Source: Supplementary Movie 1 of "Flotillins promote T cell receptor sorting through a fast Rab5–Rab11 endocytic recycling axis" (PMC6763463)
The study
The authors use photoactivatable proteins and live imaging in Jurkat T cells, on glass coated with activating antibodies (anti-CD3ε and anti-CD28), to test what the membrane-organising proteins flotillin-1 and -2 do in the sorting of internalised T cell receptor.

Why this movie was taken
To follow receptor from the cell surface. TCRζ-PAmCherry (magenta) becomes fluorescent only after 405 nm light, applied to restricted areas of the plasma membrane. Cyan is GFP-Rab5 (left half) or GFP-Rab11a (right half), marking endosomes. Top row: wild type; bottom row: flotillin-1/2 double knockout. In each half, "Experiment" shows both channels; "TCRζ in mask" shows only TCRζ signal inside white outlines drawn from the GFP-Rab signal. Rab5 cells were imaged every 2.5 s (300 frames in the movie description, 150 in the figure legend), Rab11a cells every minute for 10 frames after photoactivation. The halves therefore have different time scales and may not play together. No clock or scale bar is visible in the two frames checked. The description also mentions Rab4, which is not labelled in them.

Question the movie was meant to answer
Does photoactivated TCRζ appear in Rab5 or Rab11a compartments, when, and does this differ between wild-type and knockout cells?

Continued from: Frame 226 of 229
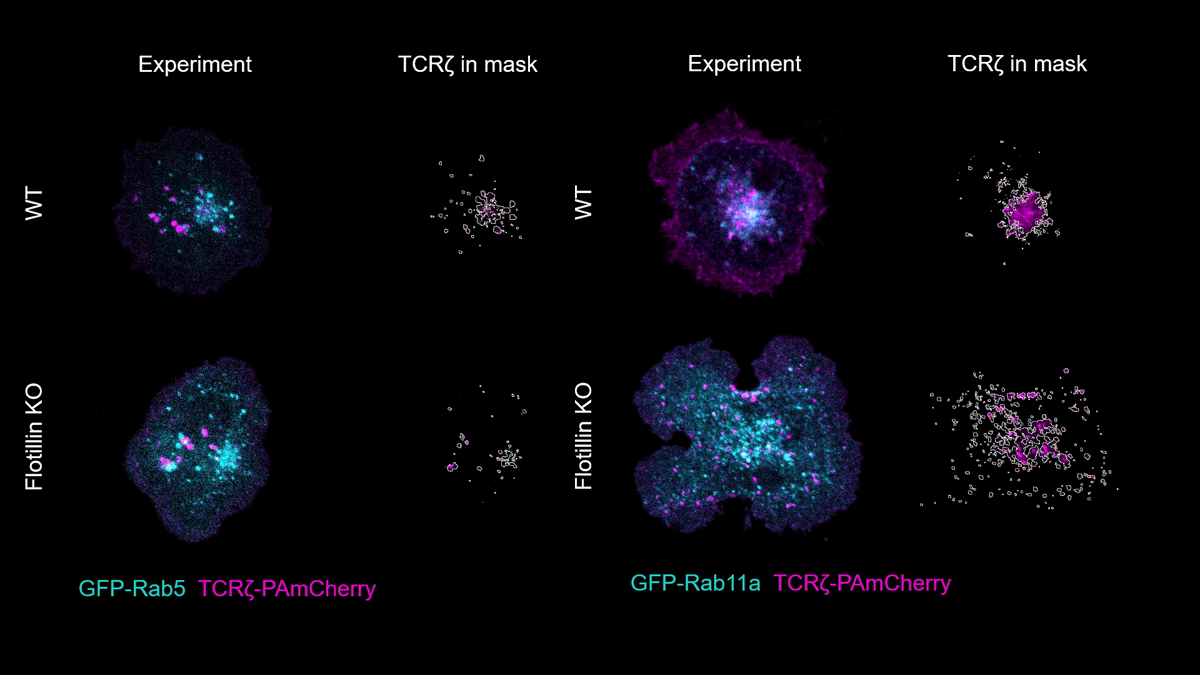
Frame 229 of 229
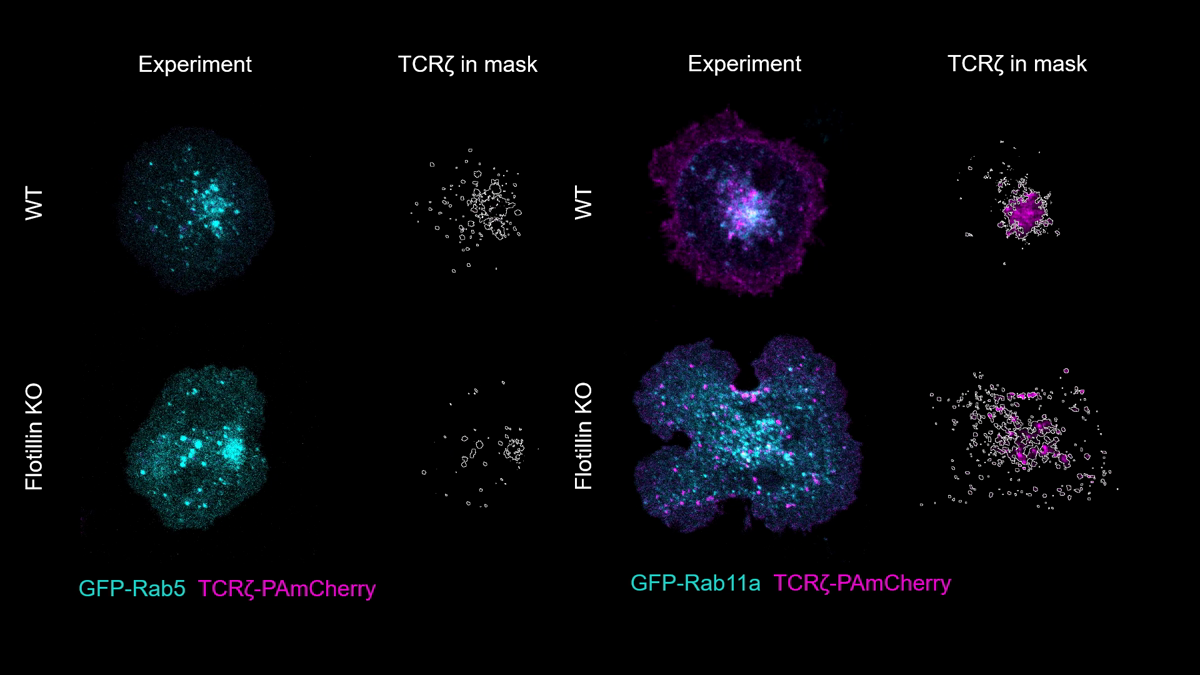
The receptor does not leave these cells here; the Rab5 recording has restarted at its pre-activation image. In both Rab5 cells nearly all TCRζ-PAmCherry vanishes at once from rim, puncta and masks, while Rab5 brightens and its endosomes and the cell outlines return to those of the first frame. Export, degradation or bleaching would not do all this together in two separate cells.

Read as a baseline, the wild-type cell already has faint TCRζ specks beside its Rab5 cluster, one of them where the largest Rab5-negative punctum later lay. That punctum may therefore be stored receptor lit in place rather than freshly internalised. GFP-Rab5 fell mainly while TCRζ was being activated and then held nearly level, so the later, much larger loss of TCRζ is not a general loss of focus. It occurred in membrane and Rab5 endosomes alike, which favours bleaching over onward sorting.

The Rab11a cells are unchanged. Across the movie, receptor concentrates in wild-type Rab11a endosomes from the first image after activation, whereas the knockout's gain it slowly and sparsely, consistent with flotillins supporting sorting, though each condition is one cell.

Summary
These Jurkat cells carry TCRζ both at the antibody-engaged surface and in internal vesicles. From other work, Rab5 endosomes sort internalised receptor and Rab11a endosomes recycle it, and flotillins are needed for TCR recycling but not for its uptake (PMC5913236). Times are nominal, since no clock is shown: one minute per Rab11a image. The Rab5 panels show 75 images, about three minutes at 2.5 s each, or longer if images were skipped.

Photoactivated TCRζ appears in both Rab5 cells at frame 5 and both Rab11a cells at frame 9. In the wild type, the Rab5 cluster contains receptor from the first lit image; this signal declines gradually from about frame 14, later in step with the membrane, while Rab5-negative puncta stay bright. Receptor spreads from the activated flank until the membrane is nearly even by frame 108. Wild-type Rab11a keeps a loaded, remodelling core until new images stop at frame 77, about nine minutes after activation began to be recorded.

In the flotillin knockout, receptor puncta appear by frames 8-17 and repeatedly abut Rab5 endosomes. A few endosomes become positive from frame 14; one stays so for most of the recording, others come and go, and the large cluster is only weakly labelled. Knockout Rab11a gains receptor gradually. Frame 229 repeats the Rab5 panels' frame 1, so receptor was not lost biologically.

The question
Partly. Photoactivated TCRζ appears in Rab5 and Rab11a masks in both genotypes, earlier and more fully in wild type. Wild-type Rab5 is positive at frame 5 and holds roughly 15% of the cell's TCRζ signal from frame 14 onward; knockout Rab5 is essentially empty at frame 8 and then holds about 5-7%. Much of that gap reflects a smaller Rab5 area: relative to the cell average, knockout Rab5 rises from no enrichment to about twofold by frame 61, near the wild type's. Wild-type Rab11a is enriched about 2.4-fold from frame 9. Knockout Rab11a rises from about 1.2- to 1.5-fold by frame 77, its mean masked signal nearly doubling. This is consistent with flotillins supporting sorting, with delivery slowed rather than abolished. Wild-type arrival is not resolved, because signal is present when first seen and may include stored receptor. Activated areas differ, the knockout Rab5 mask display hides faint signal, overlap does not prove entry, and each condition shows one cell.

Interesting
First, bright knockout carriers increasingly touch or overlie Rab5 (about 57% at frames 14-26, 85% at 201-226, against 33-44% for displaced positions), whereas bright wild-type puncta become almost Rab5-free. Tethering with limited fusion, or a separate compartment, could explain this. I am moderately confident in the proximity, not in the cause. Super-resolution or correlative electron microscopy, additional endosome markers and flotillin re-expression would test it.

Second, large Rab5-negative TCRζ puncta persist in the wild-type cell (frames 5-226). The largest is bright in the first lit image although it lies away from the activated flank, and a faint speck sits there at frame 1. It may be a stored pool lit in place. Confidence is moderate. Labelling surface receptor with a Fab fragment, or activating while endocytosis is blocked, would separate stored from internalised receptor.

Third, Rab11a is compact in the wild-type cell but dispersed in the knockout, which also develops deep clefts (frames 39-77). Flotillin loss might disturb recycling-endosome positioning or cortical actomyosin, but cell variation, spreading or GFP-Rab expression could explain it. Confidence is low. Blinded measurement across many cells with centrosome, microtubule and actin markers, plus rescue, would decide.

